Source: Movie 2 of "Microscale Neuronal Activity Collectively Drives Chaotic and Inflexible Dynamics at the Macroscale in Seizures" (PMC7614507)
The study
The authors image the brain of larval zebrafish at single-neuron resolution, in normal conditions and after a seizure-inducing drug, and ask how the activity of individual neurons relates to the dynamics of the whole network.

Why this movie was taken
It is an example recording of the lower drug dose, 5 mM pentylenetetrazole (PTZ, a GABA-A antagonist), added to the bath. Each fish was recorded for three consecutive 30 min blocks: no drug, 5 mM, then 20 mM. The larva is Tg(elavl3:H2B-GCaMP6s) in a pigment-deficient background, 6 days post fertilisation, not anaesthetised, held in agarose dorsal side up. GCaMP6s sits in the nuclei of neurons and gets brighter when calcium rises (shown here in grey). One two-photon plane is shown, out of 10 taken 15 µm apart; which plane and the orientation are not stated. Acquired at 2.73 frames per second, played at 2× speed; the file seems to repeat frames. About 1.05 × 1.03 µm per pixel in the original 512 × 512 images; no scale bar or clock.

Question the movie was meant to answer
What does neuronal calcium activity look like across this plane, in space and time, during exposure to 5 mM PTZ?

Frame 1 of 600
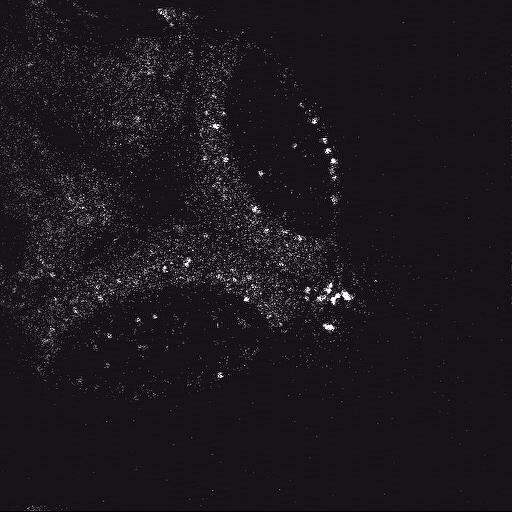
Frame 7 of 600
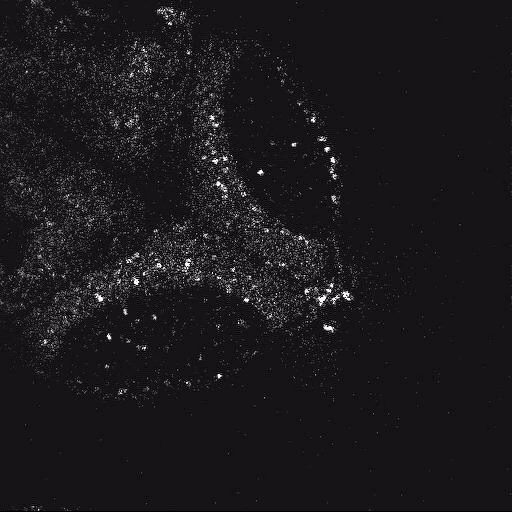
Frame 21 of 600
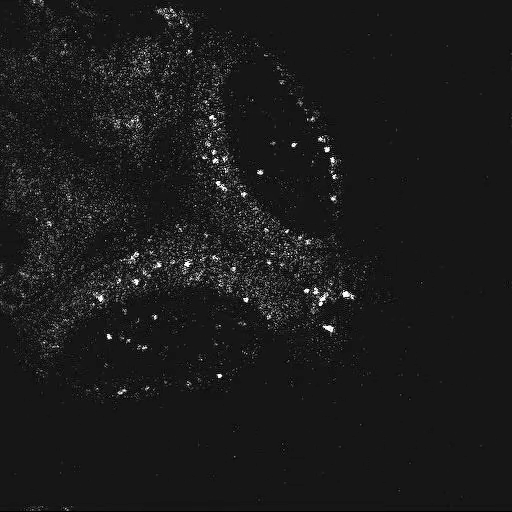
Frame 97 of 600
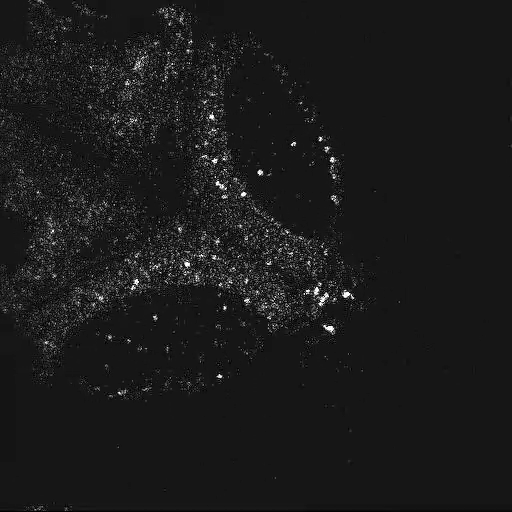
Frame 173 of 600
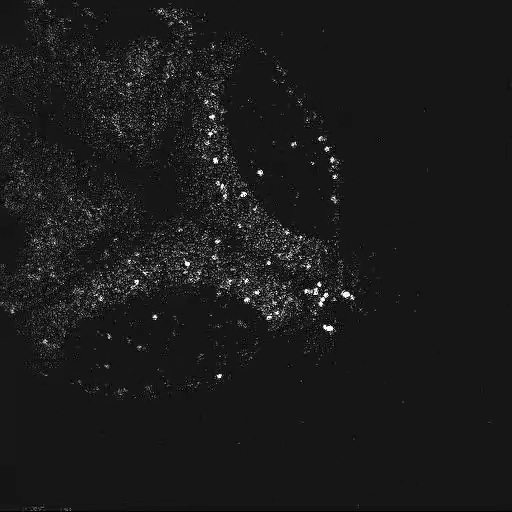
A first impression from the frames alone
A distant pair of tectal neurons switches on and off together on a tens-of-seconds time scale. From the earlier whole-movie analysis: two non-neighbouring nuclei share three on-periods of roughly 15, 30 and 65 s, with a correlation of 0.94, far above nearly all other pairs. Neurons between them follow faster, local episodes. Inference: this suggests a slow plateau-like state or specific shared input that cuts across the compact spatial groups, and it is easily missed in regional averages. The three on-periods also lengthen over the recording, which could reflect a drug effect or chance.

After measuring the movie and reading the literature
Two distant brain cells rise and fall together
In one young zebrafish, two nerve cells about 135 micrometres apart in the visual midbrain brighten and dim together for tens of seconds, both before and during a low dose of a seizure drug, while the cells detected near and between them do not; what links them was not tested.

First, what could not be settled: the cause of the pairing (no perturbation, behaviour, light record or other planes), whether other fish have such pairs, and whether it survives 20 mM, where the cells could not be identified securely.

Tectal neurons are usually found active in compact local groups. Here two nuclei in one tectal hemisphere, 135 µm apart, share three on-periods of about 11, 26 and 70 s. They agree in 93% of frames, against at most 78% when one trace is shifted, and correlate at 0.94. None of 24 detected cells between them exceeds 0.45 with A, and the best third location in the plane reaches 0.60. The first reader's observation stands.

The match includes faster fluctuation: 0.80 and 0.81 in the two long on-periods, near zero lag. It is imperfect. One off period also shows 0.69, and only 12 of 25 peaks of A have a partner in B, though shifts give at most 9.

Slow traces match easily by chance, and 2.5% of fully shifted data sets contain a pair this good. The needed test is the drug-free movie of the same field. The same nuclei, found by surrounding anatomy, correlate at 0.83, where shifts reach 0.33, and form the top distant pair once shared components are removed. There the coupling is looser: all 10 episodes of B overlap A, but A is on alone for 20% of the time, and peak matching does not beat the best shift. That fits A having extra input or a lower threshold, and argues against one source imaged twice. No other cell has an equal copy at that offset; motion is small.

So in this fish the pairing exists without drug and at 5 mM. It is not a drug effect, and the lengthening of on-periods is three events with no echo in the drug-free block. Such persistence is rare but not unique: 6 of 19 strongest distant pairs keep a fast correlation above 0.5, in three groups of cells. A specific common drive is my preferred inference; direct coupling, an assembly in unseen planes, or luminance-following cells remain open.

In the source paper, nine of eleven figures were viewed. They average correlation over distance and build avalanches from neighbours; none follows such a pair. The nearest known result is distant 'satellite' cells of compact tectal assemblies. What is left is one coreless distant pair, found again at 5 mM PTZ: a new case of a known kind.

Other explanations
1. Chance among slow traces: 0.03. Movie 2 alone allows it (2.5%), but the pre-specified pair recurs in Movie 1 at 0.83 against a best shift of 0.33.
2. Ghost, double detection, scan-line or compression artefact: 0.03. 0 of 843 and 0 of 878 other tests at the same offset reach the pair's value (next best 0.69 and 0.38); different lines; A and B differ for 20% of Movie 1.
3. Motion or focus: 0.01. Neighbours do not follow (-0.47 to 0.36); neuropil flat.
4. Caused by PTZ, or on-periods lengthened by it: pairing exists without drug; lengthening is 3 events, not seen in Movie 1 (A 4, 26, 36, 46, 9, 25, 13, 18, 17 s). 0.03 for pairing; cannot tell for length.
5. Direct electrical or synaptic coupling: 0.15. Not testable at 0.37 s sampling; 135 µm separation does not exclude it.
6. Subtypes of the best explanation, all untested: part of a sparse assembly in unseen planes (about half of it); luminance-following cells such as tectal pyramidal neurons (about 0.2).

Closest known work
Nearest: PMC6850560 (opened by keyword; Diana 2019, same group): spontaneous tectal assemblies in darkness, over 90% compact, some with a few spatially separate 'satellite' cells, assemblies of at least 5 neurons, extended periods of activity allowed. Same: distant tectal co-activity. Left as new: two cells with no visible compact core, and the same pair found again at 5 mM PTZ.
PMC6021757 (opened by keyword; review): correlated tectal neurons form compact groups. Here distant.
PMC9940913 (opened by keyword): tectum tiled by localised assemblies, dispersed ones elsewhere.
PMC7055648 (opened by keyword): strong long-distance correlations between parcels, not cells.
PMC8788132 (opened by keyword): pyramidal neurons follow luminance over tens of seconds; a candidate class only.
PMC6424556 (opened by keyword): tectal ensembles and PTZ synchrony, no such pair in passages read.
PMC7886788 (abstract only): torus longitudinalis convergence on pyramidal neurons.

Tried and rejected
Went against the reading: Movie 2 alone reaches only 2.5% in an all-pair surrogate; fast match also 0.69 in one off period; only 12 of 25 and 18 of 36 A peaks matched, the latter not above the best shift; A on without B for 20% of Movie 1; not detected at 20 mM.
The pair is not the only persistent one: of 19 distant Movie 2 pairs with fast r above 0.8, 6 keep r above 0.5 in Movie 1 and 2 keep above 0.7. 16 pairs exceed 0.5 in both movies, forming three groups: this pair, another pair, and one dispersed 7-cell group.
Rejected: drug-caused pairing, lengthening trend, ghost, motion, global or ensemble drive, a strong third in-plane member, general stability of the map (r 0.04-0.08).

